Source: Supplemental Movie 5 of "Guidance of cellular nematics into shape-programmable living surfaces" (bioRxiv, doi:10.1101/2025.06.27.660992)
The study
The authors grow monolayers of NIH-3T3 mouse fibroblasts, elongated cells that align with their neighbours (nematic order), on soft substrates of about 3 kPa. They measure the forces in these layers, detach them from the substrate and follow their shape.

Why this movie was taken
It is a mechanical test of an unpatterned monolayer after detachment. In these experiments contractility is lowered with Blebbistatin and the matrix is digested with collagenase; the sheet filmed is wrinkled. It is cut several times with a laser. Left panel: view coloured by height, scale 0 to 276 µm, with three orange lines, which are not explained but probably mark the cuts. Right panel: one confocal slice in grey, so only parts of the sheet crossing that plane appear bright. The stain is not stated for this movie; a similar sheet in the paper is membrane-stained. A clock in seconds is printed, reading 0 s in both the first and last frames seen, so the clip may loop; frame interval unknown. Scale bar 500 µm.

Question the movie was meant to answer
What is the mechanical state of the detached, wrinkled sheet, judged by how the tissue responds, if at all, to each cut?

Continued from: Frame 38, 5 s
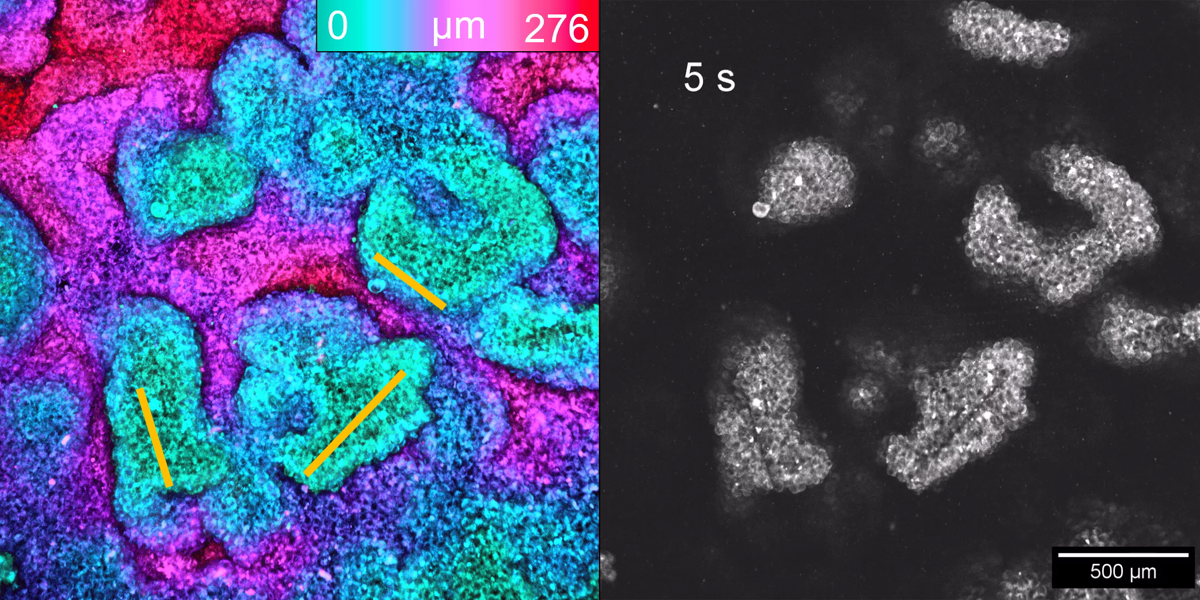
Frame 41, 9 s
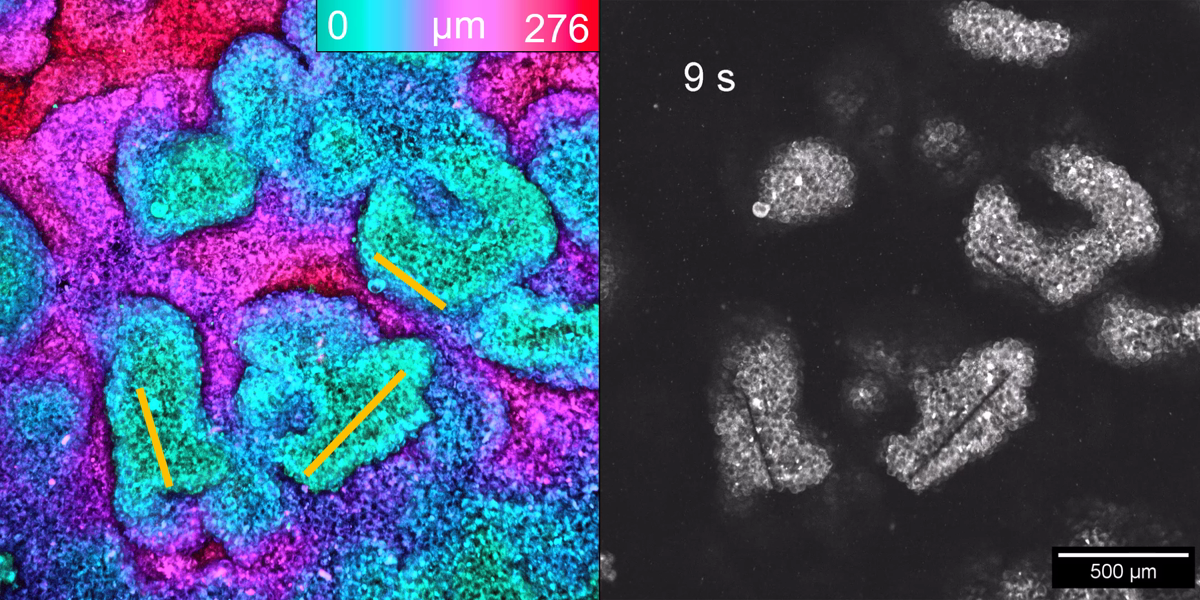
The replay shows the laser finishing its first round on the two lower folds, with no recoil yet. Between 5 and 9 s the beaded seam in the right-hand fold joins into a nearly continuous dark line and the left-hand seam sharpens, as repeated hits remove or bleach the cells left between earlier ones. Both seams stay less than a cell wide, and a faint seam begins along the third line. Because two more rounds follow, this stage is probably an incomplete cut, and its stillness is weak evidence about stress.

The seams end close to the ends of the drawn lines and do not visibly run on into uncut tissue. A sheet under strong tension, weakened by collagenase, might be expected to tear onward from a cut's tips, as untreated-tension layers in this study do when collagenase fractures them. The lack of tearing modestly supports low stored stress, although a shallow cut or strong cell-cell adhesion could also prevent it. In the uncut domes, rounded cells keep the same neighbours. As a replay, this is not independent evidence.

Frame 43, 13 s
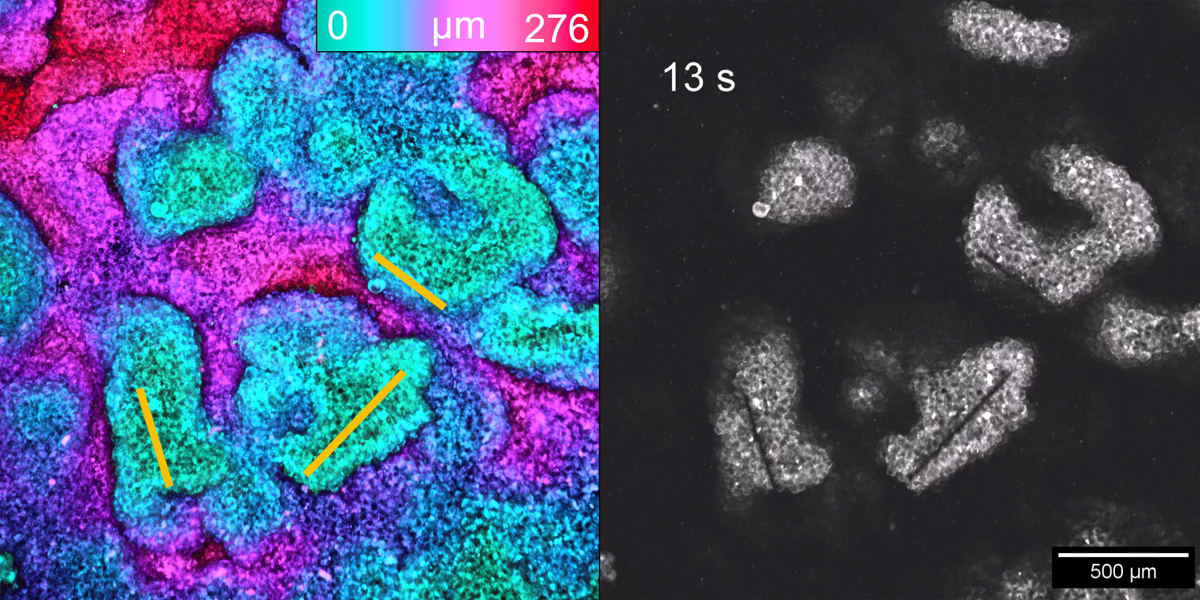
The severed tissue is still nearly motionless in this replay while the seams themselves go on developing. From 9 to 13 s both lower seams darken and widen slightly, to just over 20 µm, without their flanking cells moving apart by more than about 1 µm. The third cut, in the curved upper fold, develops from a faint trace to a thin dark line. A pause at 11 s, then specks at 13 s over the upper and right-hand folds, mark the start of the second laser round, so continued removal or bleaching of cells explains the change better than recoil.

The third cut runs close to where its fold slopes out of the slice, leaving only a narrow strip of tissue outside it. Such a strip should be easy to displace if the fold stored much bending or tension, yet by 13 s it has not pulled away. Before the second round, this may mean only that tissue at another depth still holds it. The uncut dome keeps its packing of rounded cells. Being a replay, this adds no independent evidence.

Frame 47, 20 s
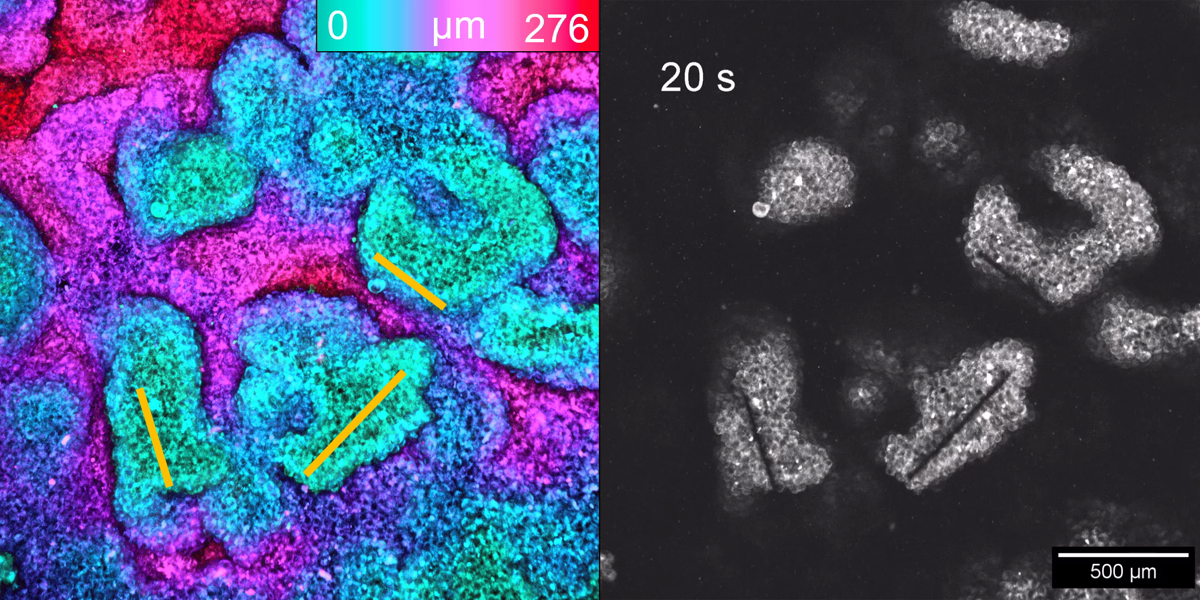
The right-hand fold again starts to move: from 13 to 20 s of the replay its inner half slides about 3 µm away from the cut while the second laser round passes, and all three seams broaden. The shift is only about a tenth of a cell, easy to miss by eye, and the left-hand cut shows no parting of its flanks. This repeats the first run, so it adds no independent evidence for weak residual stress.

The uncut dome gives a separate, weaker clue. Its cells keep the same neighbours, and their outlines look round and bulging rather than drawn out along one direction. Strong tension along one axis would tend to elongate cells that way. The rounded shapes probably mean that each cell's own cortex, even with myosin II inhibited, shapes it more than pull from its neighbours does, now that it has lost its spread adhesions. Shape is not a stress measurement, though, and equal tension in all directions would not elongate the cells.

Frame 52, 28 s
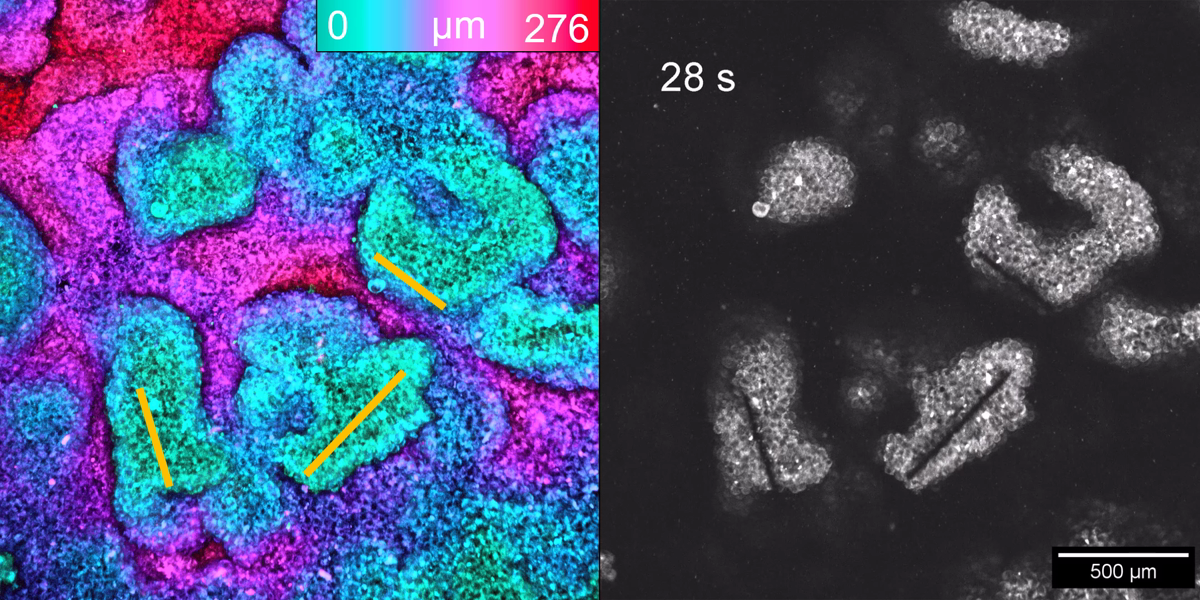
The laser makes its third round and the cut folds keep opening slowly. At 24 s specks dot the right-hand and upper cuts; by 26 s those in the right-hand fold are gone, the few left on the upper fold lie toward its other end, and the left-hand fold is being hit, as it still is at 28 s. Such a brief signal, shifting from fold to fold and spilling onto dark background in regular rows, fits laser light picked up during scanning better than debris or bubbles.

The third seam then looks darker and more continuous, and its narrow outer strip bows outward by a few micrometres between 20 and 28 s, most at its middle. Over the same seconds the inner half of the right-hand fold slides about 5 µm from its cut, while the left-hand cut does not part. The later rounds therefore do release motion, but slowly and by only a fraction of a cell, consistent with little in-plane stress. As a replay, this adds no independent evidence, and bridging tissue at other depths remains possible.

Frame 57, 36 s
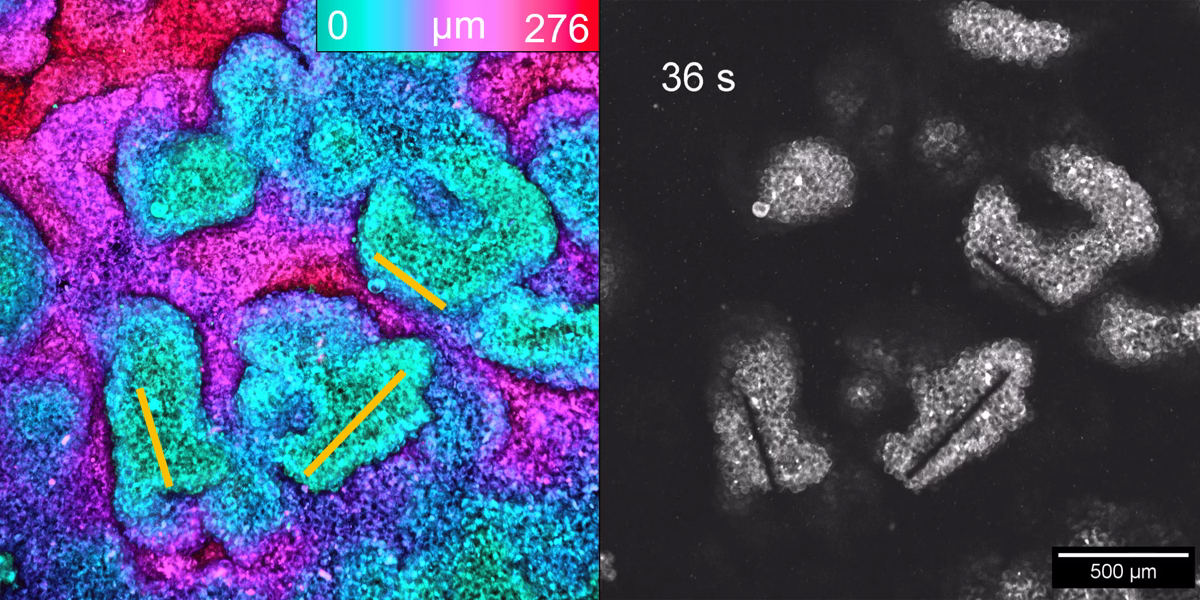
The replay again shows slow opening after the laser has stopped: from 28 to 36 s no new specks mark the cuts, yet the inner half of the right-hand fold slides another 4 to 5 µm and the upper fold's outer strip swings slightly outward. The left-hand cut does not part. This repeats the first run, so it is not independent evidence for weak residual stress.

The uncut dome gives a limited check on out-of-plane motion. Where a fold curves through the confocal slice, rising or sinking should enlarge or shrink its cross-section and bring different cells into view, yet the dome keeps the same outline and cells. The cuts therefore probably trigger no substantial lifting or flattening there, as expected if that dome is not held up by tension across those lines. In the cut folds the same cells also stay in view as they shift, so sliding within the slice is the simpler reading, with some tilt possible. Steep fold sides would hide small height changes, and the height map shows no seams, so it was probably recorded once and cannot report a response to cutting.

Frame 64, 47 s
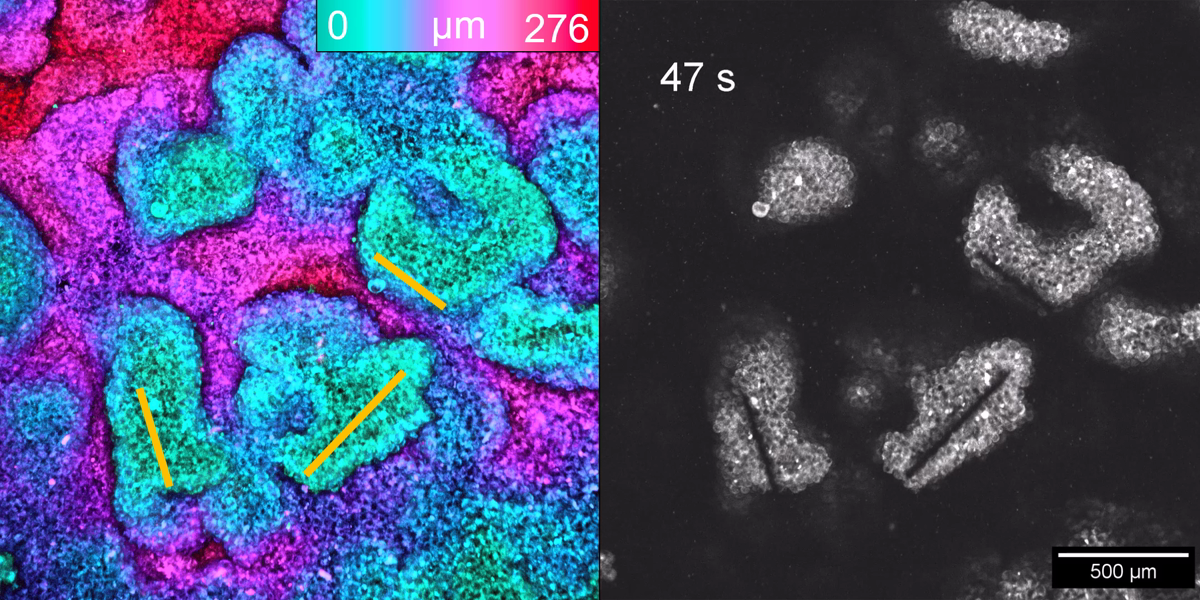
The cut folds are still creeping apart, more slowly: from 36 to 47 s of the replay the inner half of the right-hand fold slides another 4 to 5 µm, all cells stay within about a cell width of their starting places, and the left-hand cut keeps its width. This repeats the period up to about 19 s after the last sign of the laser, so it adds no independent evidence.

The uncut dome shows how the tissue holds together at rest. Its rounded cells keep the same neighbours, and even a large, bright cell bulging from its margin stays in place rather than drifting off. Cell-cell adhesion, perhaps helped by matrix that survived collagenase, is probably enough to hold such loosely placed cells. The weak recoil therefore need not mean the tissue is falling apart: cells can cohere while carrying little tension. The block-like sliding of the right-hand fold's inner half, with neighbours moving together, fits such cohesion. Slower relaxation and bridging tissue at other depths remain possible.

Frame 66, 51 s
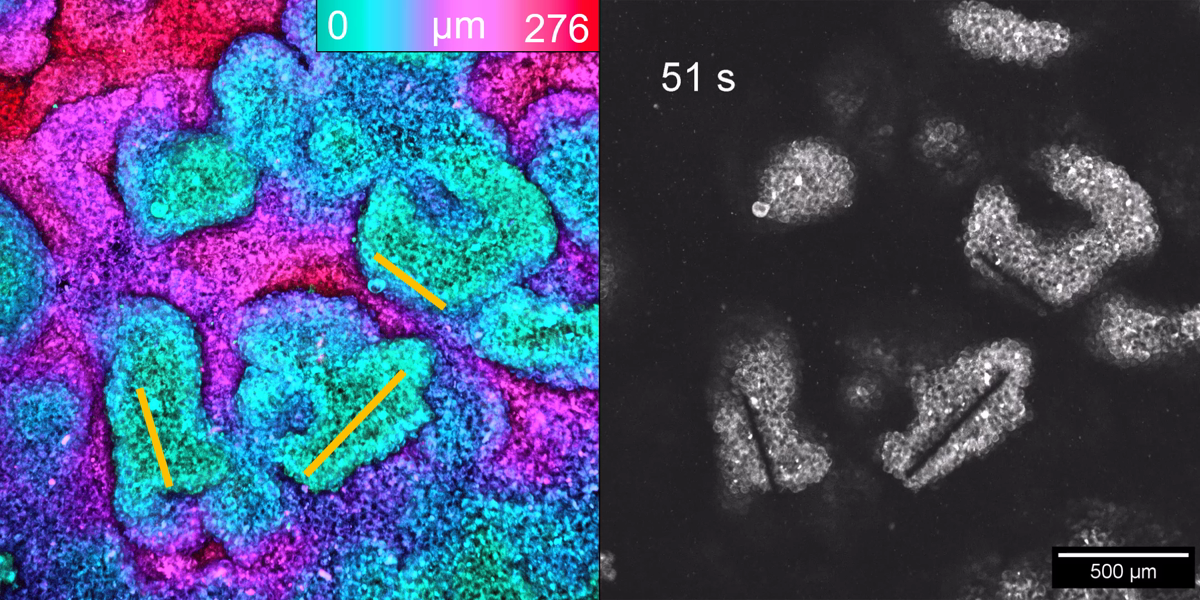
The sheet is close to rest: from 47 to 51 s of the replay the right-hand fold creeps by another 1 to 2 µm, its cut barely widens further, and the uncut dome keeps the same packed cells. These repeat the first run's last seconds, so they add no independent evidence.

The seams staying open also bears on compression. Each gap gives the flanking cells room to move into, so a strongly compressed sheet should have narrowed it, yet no gap closes and two open slightly. A thin sheet tends to buckle before storing much in-plane compression, so wrinkling probably relieved it before cutting. A purely elastic buckle should still hold bending stress, and cutting along a fold might then let it flatten; the slow sliding of the cut halves could be a small amount of such unbending. The largely preserved fold shapes more probably reflect cells that rearranged and set the shape, though partial-depth cuts or support from surrounding tissue could also hold them. Relaxation beyond this minute remains untested.

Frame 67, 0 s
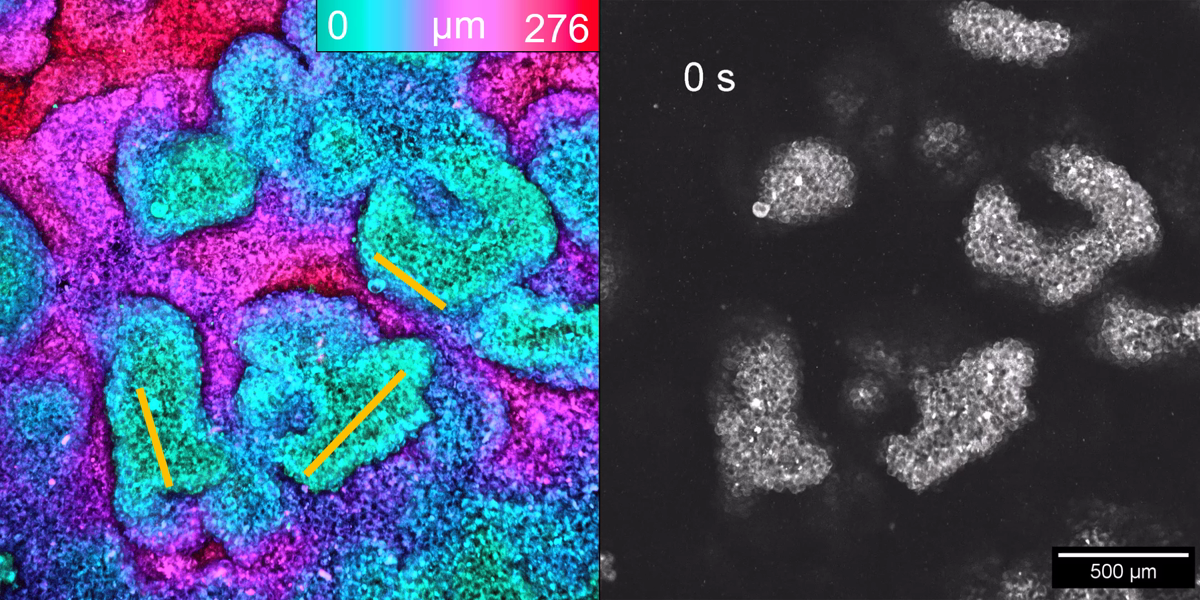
The tissue has not healed: the clock returns to 0 s and the same cells fill all three cut lines, so the clip has looped again and nothing has resealed.

Against this uncut sheet, the 51 s state shows a strip roughly one cell wide lost along each line. Cells on both sides have shifted by less than a cell width, but not by nothing: the inner half of the right-hand fold lies about 20 µm away from its starting place, its edges are roughly 9 µm further apart, and the fold as a whole is about 10 µm broader. The strip outside the third cut is bowed outward by a similar net amount. The left-hand flanks have not parted. Ablation or bleaching thus explains most of each gap, and slow recoil the rest in two of the three. The uncut dome and its bulging cell match almost exactly.

Over this minute, the detached sheet therefore behaves as cohesive, with only weak and uneven residual stress, its wrinkles probably set by cell rearrangement rather than sustained tension. Full-depth cutting and slower relaxation remain unproven, and without an untreated detached control the drugs' role is open.

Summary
Attached NIH-3T3 fibroblasts pull on their substrate, neighbours and matrix. Once the sheet is detached, that pull is no longer balanced by anchorage, so the sheet can shrink and buckle. Here blebbistatin should weaken myosin II and collagenase should remove collagen links, leaving mainly cell adhesion and cortical stiffness to hold the tissue. At 0 s the sheet is already folded, with rounded, packed cells on the folds crossing the slice. Brief specks of laser light date three rounds of cutting, at about 3 to 9 s, 13 to 17 s and 22 to 28 s. The first round opens seams narrower than a cell in the two lower folds and a fainter one in the curved upper fold, without moving the flanking cells. As the second round passes, the inner half of the right-hand fold begins to slide from its cut, and it keeps moving, ever more slowly, after the laser stops: about 4 µm by 20 s, 9 µm by 28 s and 20 µm by 51 s. Its outer half follows half as far, so the edges part by about 9 µm. The upper fold's outer strip bows outward by a similar net amount, while the left-hand cut does not part and the uncut dome stays still. The clip then loops to the uncut sheet. The replay is not a second experiment, and the intact cells at 0 s are not healing.

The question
The movie answers partly. The wrinkled sheet responds to cutting mostly by losing cells or stain in the laser's path, plus a weak, slow and uneven opening. That opening outlasts the laser by more than 20 s, so ablation or bleaching alone does not explain it; little residual tension or bending stress, relaxing viscously, probably does. If the longest cut, about 630 µm, is full depth, the separation corresponds to a stretch of only about 1% in a simple flat sheet. For scale, in an attached, patterned layer from another movie of the study, a cut under 200 µm long opened to about 70 µm within about 9 s, though that layer differs in more than detachment. Strong compression is unlikely, because no gap closes. Still unproven are full-depth severing and what happens after 51 s, since the creep had not quite stopped. Without an untreated detached control, the drugs' role also remains open; elsewhere, detached NIH-3T3 sheets still shrink when actin remodelling or Rho-kinase is inhibited [PMC13274700], so passive relaxation during detachment could lower stress too.

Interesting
First, the folds include domes, ridges and a curved fold with no shared direction. This could mean nearly isotropic shrinkage, or local direction set by the earlier cell alignment and its defects. I am sure of the shapes but unsure of the cause; mapping alignment before detachment and comparing it with the folds would test it.

Second, dark seams precede any motion by several seconds, and motion starts only around the second laser round. The first round may have bleached or only partly cut the tissue, as too little laser power does elsewhere [PMC10366990]. Confidence is moderate, since tissue viscosity could also delay the start; imaging the cut in depth after each round would decide.

Third, the three cuts respond differently: the right-hand and upper folds open, the left-hand one does not. The difference is measurable but small. Stress may vary with fold shape or with the old cell alignment, or the left-hand cut may be shallower. Also, in the right-hand fold both halves move the same way, so the fold may be sliding or tilting as well as opening. Repeating cuts along and across single folds, imaged in three dimensions for an hour, would test this.

